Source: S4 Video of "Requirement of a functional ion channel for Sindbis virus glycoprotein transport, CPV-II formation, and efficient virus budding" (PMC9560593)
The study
The authors investigate what 6K, a small ion channel protein of Sindbis virus (an alphavirus), does in virus assembly and release. They use viruses in which 6K is deleted, replaced by ion channels of other viruses, or fluorescently tagged, and image infected cells.

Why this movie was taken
It is one of a set of live-cell movies comparing tagged 6K with markers of different parts of the secretory pathway. BHK-15 (baby hamster kidney) cells were transfected with mTagBFP2-SiT-N-15 (blue), a marker of the trans-Golgi network, and infected with Sindbis virus carrying miniSOG, a small fluorescent protein, at the N-terminus of 6K (green). Cells were imaged live at 37°C, 12 h after infection, on a confocal microscope with a 60X oil objective; a resonance scanner was used for miniSOG. Single panel, both channels merged. Scale bar 10 µm. An acquisition clock is printed (h:min:s); the two supplied frames both read 0:00:08.375, so the frame interval and total duration are unsure.

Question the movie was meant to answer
Where is 6K in the infected cell relative to the trans-Golgi network marker, and does its distribution change over the recording?

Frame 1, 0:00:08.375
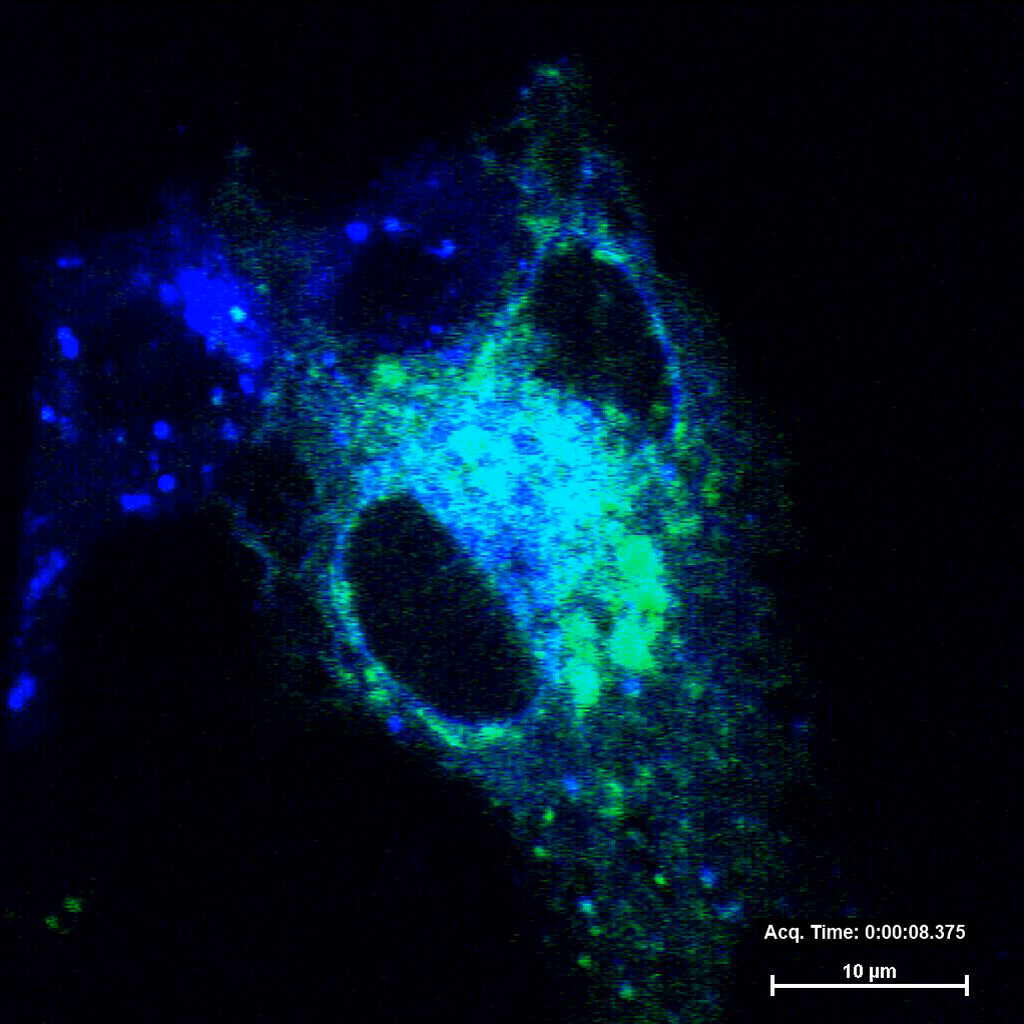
Sindbis virus is using this cell's secretory pathway to make its envelope. From other work, 6K is made within the structural polyprotein (capsid–E3–E2–6K–E1), inserted into the ER and cut free by signal peptidase (PMC12197650). The spike proteins then pass through the Golgi, where furin matures E2 late in the pathway, to budding sites at the plasma membrane (PMC8399458). Here miniSOG reports 6K, and SiT, a sialyltransferase targeting sequence, marks trans-Golgi membranes. The movie asks whether 6K travels with these membranes.

At 12 h, 6K is abundant throughout the endomembranes of the central cell, which either has two nuclei or is two cells pressed together. 6K and SiT overlap most strongly in a broad mass between the nuclei, consistent with 6K in or near the trans-Golgi, although SiT is too bright there to resolve fine structure. Both also line the nuclear envelopes, which are continuous with the ER, so some SiT probably sits in the early pathway. Beside the mass, lobed bodies are rich in 6K but poorer in SiT, and small 6K puncta extend into the periphery, possibly as transport carriers. The left neighbour has a compact SiT-bright Golgi and scattered spots, and the neighbour above has diffuse SiT; both have little 6K, suggesting weak or no infection. Bright SiT with so little 6K signal also argues against SiT bleeding into the 6K channel.

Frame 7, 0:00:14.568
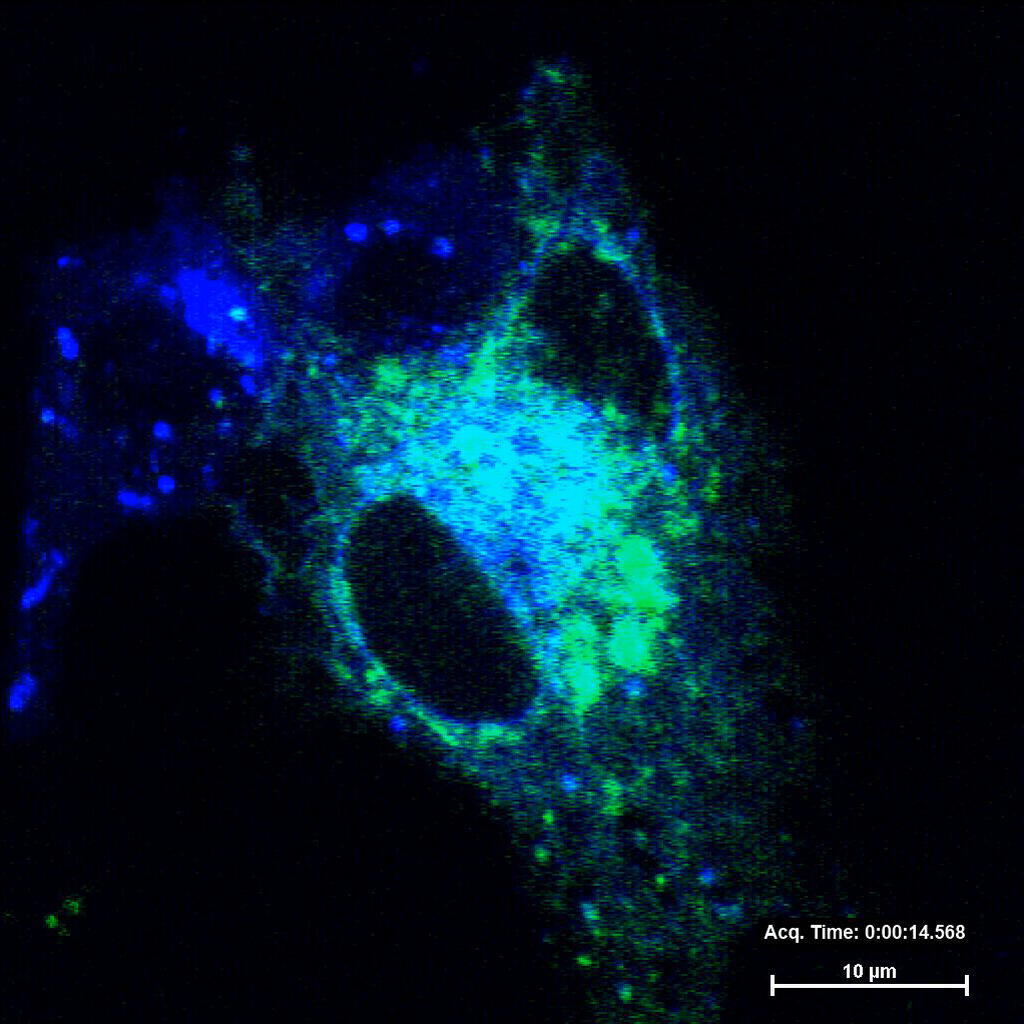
Over these six seconds the infected cell keeps 6K in the same compartments. 6K still overlaps SiT in the mass between the nuclei, both still line the nuclear envelopes, and the lobed 6K-rich bodies beside the mass persist with little change in outline. This is expected if 6K is at steady state, because in other work cargo takes minutes to pass from ER to Golgi. It does not mean that traffic has stopped.

Most identifiable 6K puncta in the periphery shift by less than about half a micron. However, each image appears to blend roughly eight seconds of imaging. A carrier running on a microtubule at about a micron per second would be smeared out, so the puncta that stay sharp are the slow, tethered or paused ones. This cannot tell us whether fast carriers are also present.

In the left neighbour, a faint SiT spot beside a small organelle carrying SiT and 6K fades, having moved away or left focus. One 6K-positive spot stays put at the SiT-bright Golgi, so it is probably a real structure. It could reflect low-level infection, material from the infected cell, or the cell's own flavins, since miniSOG is itself a flavoprotein (PMC3071375).

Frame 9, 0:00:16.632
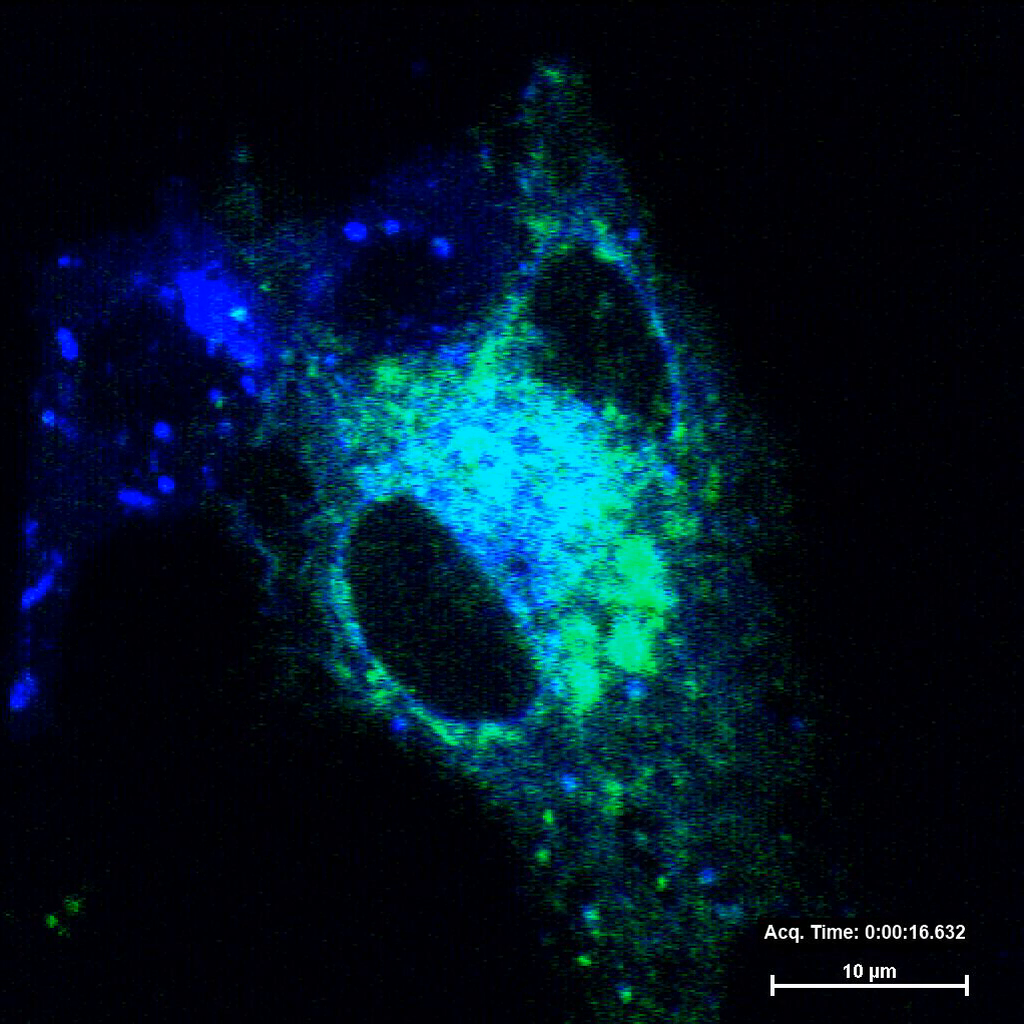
The infected cell shows 6K in the same membranes over these two seconds, but the two images share most of their blended exposure, so close agreement was bound to result and says little about how fast anything moves. 6K remains in the SiT-rich mass, the nuclear envelopes and the lobed bodies.

Within the mass, a SiT-rich patch has relatively less 6K, and beside the lower nucleus a small void is poor in both. The void may be the lumen of a vacuole or an organelle that carries neither protein. The patch suggests that 6K and SiT share this region without matching everywhere, perhaps because they occupy different cisternae or subdomains. Confocal resolution cannot separate those from closely packed neighbouring membranes.

Identifiable peripheral 6K puncta shift only about 0.1–0.2 µm, and the SiT spots in the neighbouring cells also stay nearly fixed. These are structures that held still long enough to stay sharp; sustained runs and faint carriers would be blurred away.

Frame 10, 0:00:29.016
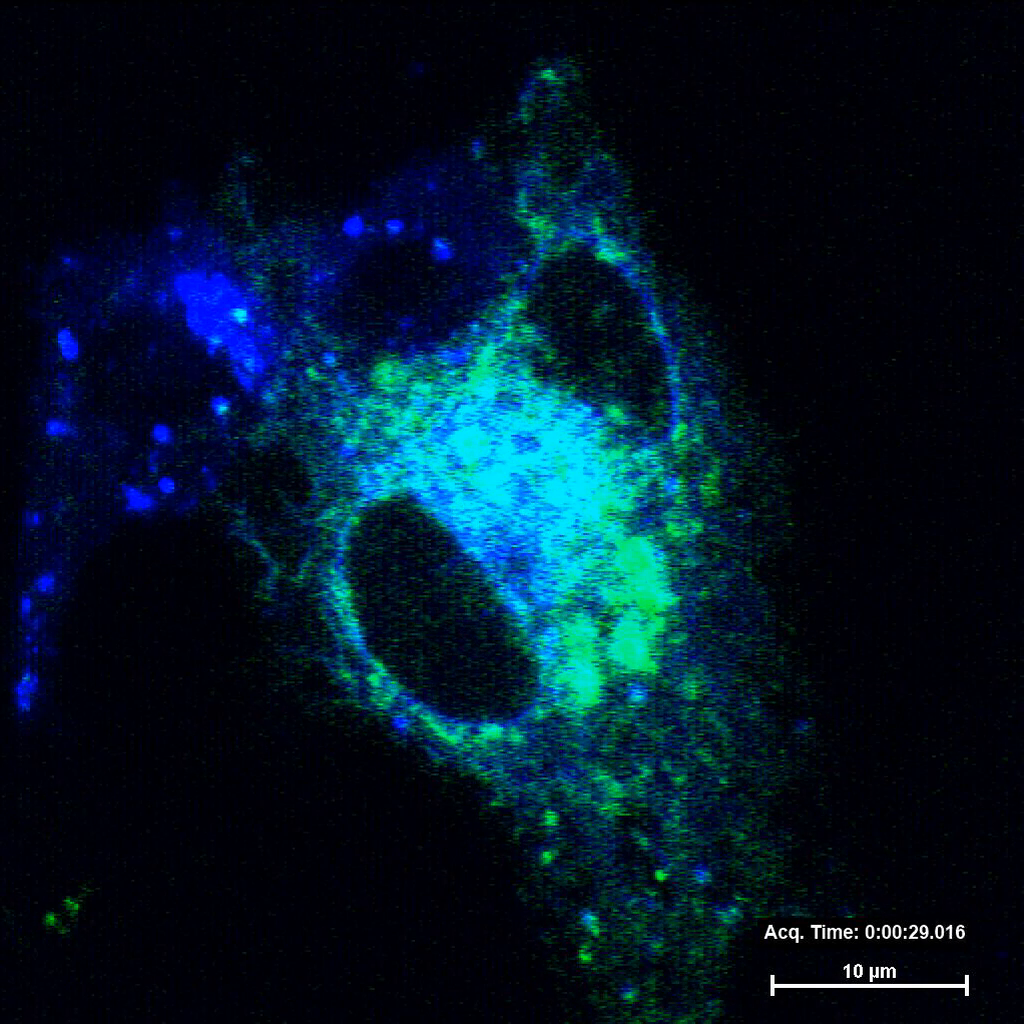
Over these 12 seconds, SiT-bearing organelles rearrange in the lightly infected or uninfected left neighbour, while 6K keeps its distribution in the central cell. Along the neighbour's outer edge, an elongated SiT body gives way to several smaller spots; a tubule may have split, or clustered vesicles may have separated or changed focal plane. Other SiT spots shift by roughly 0.5–0.7 µm. They may be post-Golgi or endolysosomal carriers, but the gap hides their paths.

Near this cell's Golgi, a SiT spot and an adjacent 6K spot now overlap more, and the SiT there has become about twice as bright, as if SiT membrane had gathered onto the 6K-bearing organelle. This suggests a shared or tethered organelle, though sequential channel capture could create some offset.

In the central cell, the SiT-rich mass, lobed 6K bodies and 6K-lined nuclear envelopes persist. This gap is longer than the blending time of one image, so the persistence is real. Most recognizable peripheral 6K puncta end within about 0.3 µm of where they were, so these have stayed tethered, paused or confined; fast carriers would not register.

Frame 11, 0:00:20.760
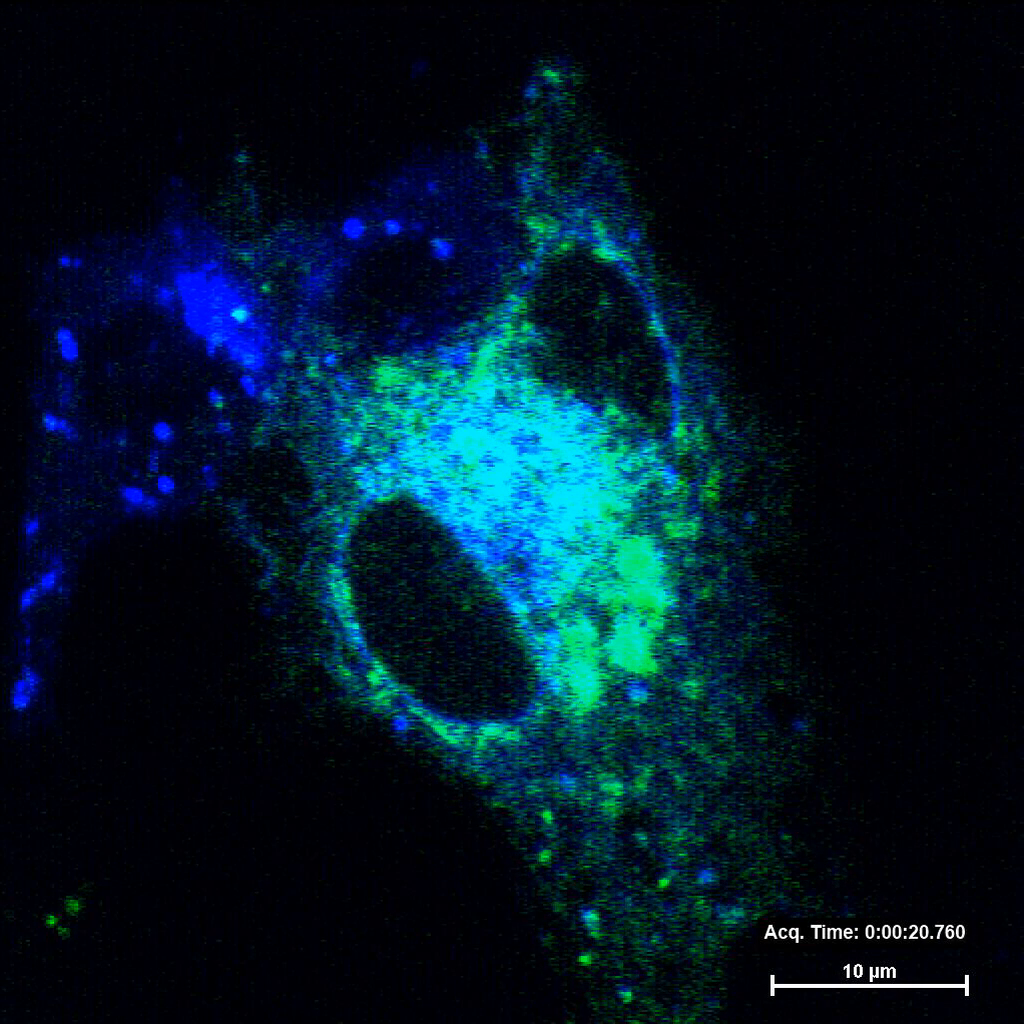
The displayed clock now reads 8.3 seconds before the last image, so one of the two is out of sequence. I read the changes in clock order, from 20.8 to 29.0 s.

Much of the neighbour's SiT remodelling falls in that interval. At 20.8 s the elongated body on its outer edge is already notched but still a joined pair of lobes, and by 29.0 s it has become separate spots, which places most of the apparent split in these eight seconds. A SiT spot just beyond the Golgi tip is distinct at 20.8 s but continuous with the ribbon by 29.0 s, perhaps through docking, fusion or a focal shift. The nearby SiT and 6K spots sit side by side, then overlap more as SiT there brightens, which fits a tethered pair or shared organelle.

The central cell keeps 6K in the SiT-rich mass, lobed bodies and nuclear envelopes. Most of its sharp peripheral 6K puncta differ by only about 0.1–0.4 µm, so these are slow or confined.

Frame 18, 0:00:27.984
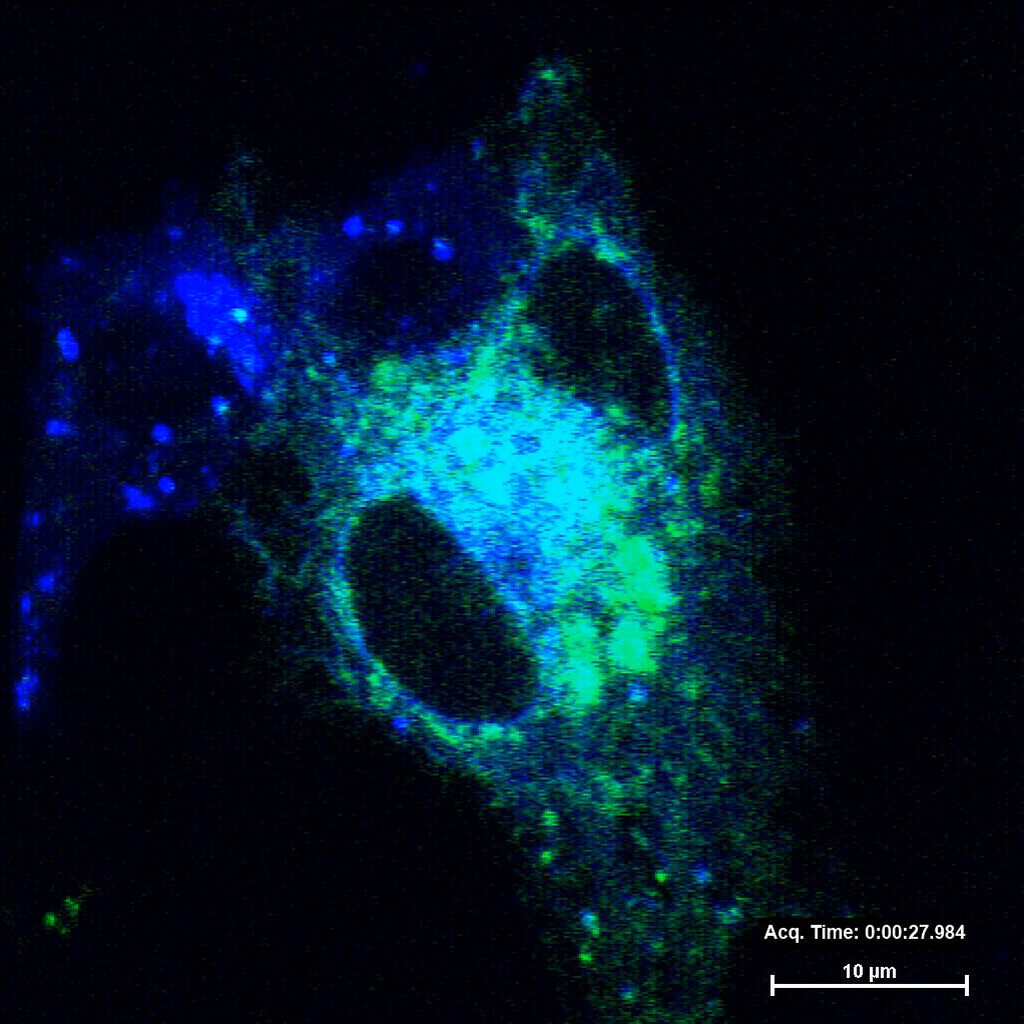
SiT organelles in the left neighbour rearrange progressively over these seven seconds. The joined pair of lobes on its outer edge parts between about 21 and 24 s, and the lower lobe then keeps shifting. The spot beyond the Golgi tip becomes continuous with the ribbon over the same period. The nearby SiT–6K pair gains SiT steadily, roughly doubling in brightness, while its 6K rises more modestly and overlaps it more. This fits SiT membrane arriving at a 6K-bearing organelle, though the organelle could also be moving into better focus. Because each image blends about eight seconds, even a sudden arrival would look gradual, so fission, docking and short motor-driven moves all remain possible and their speeds cannot be read directly.

The infected cell keeps 6K in the SiT-rich mass, lobed bodies and nuclear envelopes. Most recognizable peripheral 6K puncta stay within about 0.3 µm, but two that began about 2.5 µm apart have drawn together to about 2.1 µm, a first sign of slow motion among them.

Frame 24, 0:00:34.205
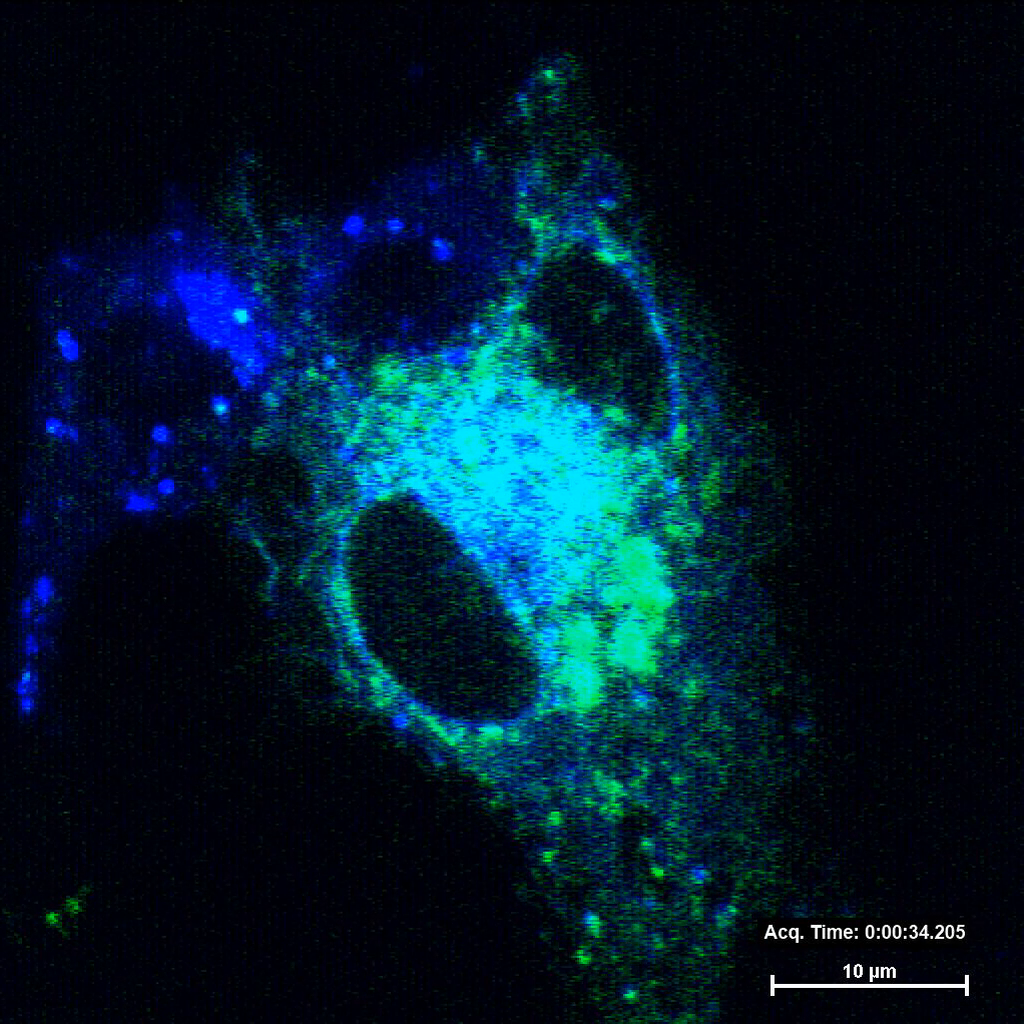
SiT organelles in the left neighbour go on shifting gradually. On its outer edge the row of spots becomes a closer-spaced chain as the uppermost moves about 0.4 µm, and an inner spot gains a short extension, perhaps a tubule or a second vesicle. The SiT–6K pair stays overlapped and slowly gains 6K, so the joint organelle formed in the last interval is holding together.

In the central cell, the small void within the SiT-rich mass persists as a shallower dip in both markers, less sharp than at 16.6 s; surrounding membranes may be shifting within it or across focus. Small SiT spots brighten beside the upper nucleus and below the lower one, probably carriers arriving or coming into focus.

6K still occupies the same mass, lobed bodies and nuclear envelopes, and most recognizable peripheral puncta stay within about 0.35 µm. The two converging 6K puncta are the exception, closing from about 2.1 to 1.6 µm, so slow movement continues in at least this pair.

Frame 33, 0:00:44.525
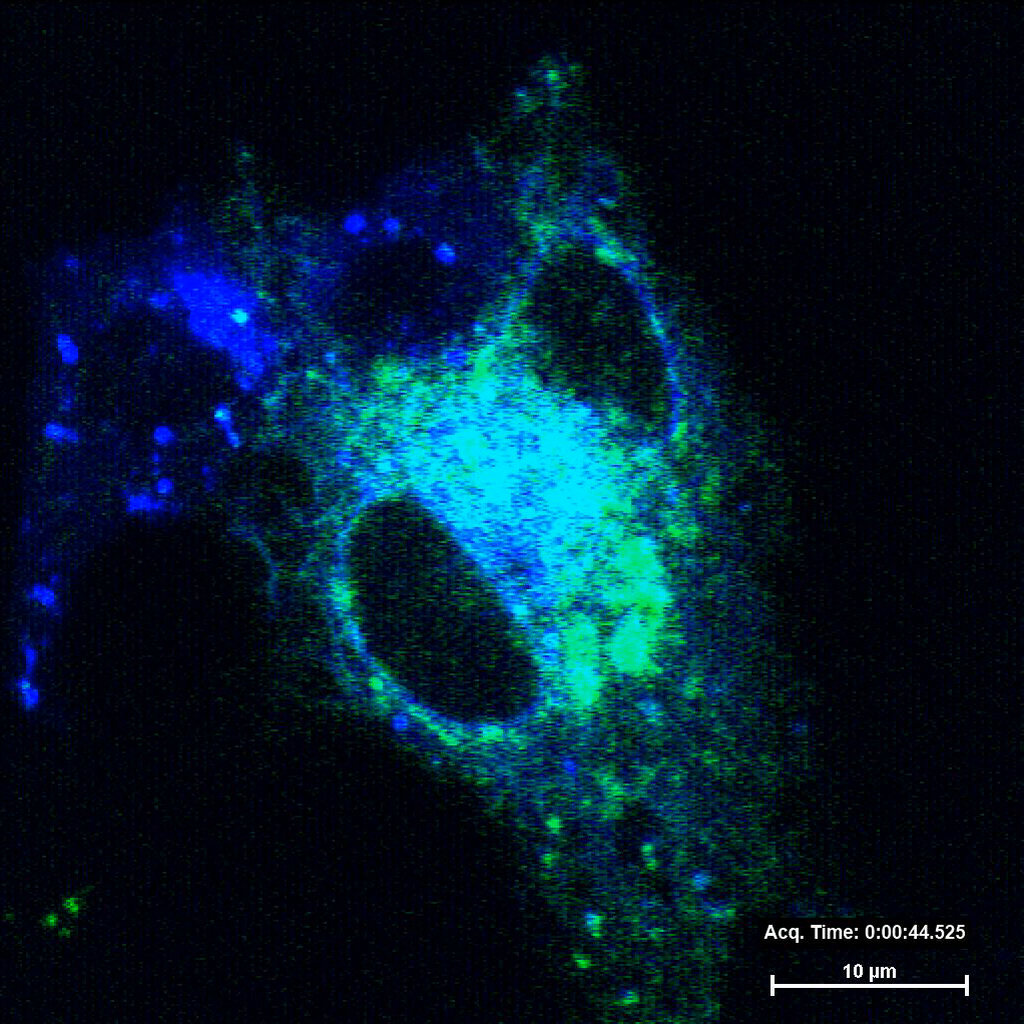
In the neighbour, the SiT–6K organelle near the Golgi puts out a SiT-positive tail nearly 2 µm long, pointing away from the Golgi, while most 6K stays at its head. Motors can pull such tubules from an organelle, leaving some cargo behind; a second SiT vesicle lined up beside it, or a tubule tilting into focus, would look similar. 6K does not evenly fill the structure, though a little is beginning to appear along the tail.

The tail emerges from about 36 s and strengthens steadily to 44.5 s, while the head slowly loses SiT, as if membrane were being drawn from one end to the other. Blending of about eight seconds per image hides the true growth speed. Over the same period, the chain on the cell's outer edge regroups into an upper body and a lower one with a thin extension.

The central cell retains 6K in the SiT-rich mass, lobed bodies and nuclear envelopes. Two peripheral 6K puncta close from about 1.6 to 0.8 µm and nearly touch, while most others stay within about 0.3 µm. The SiT spot below the lower nucleus peaks near 39 s and is already dimming.

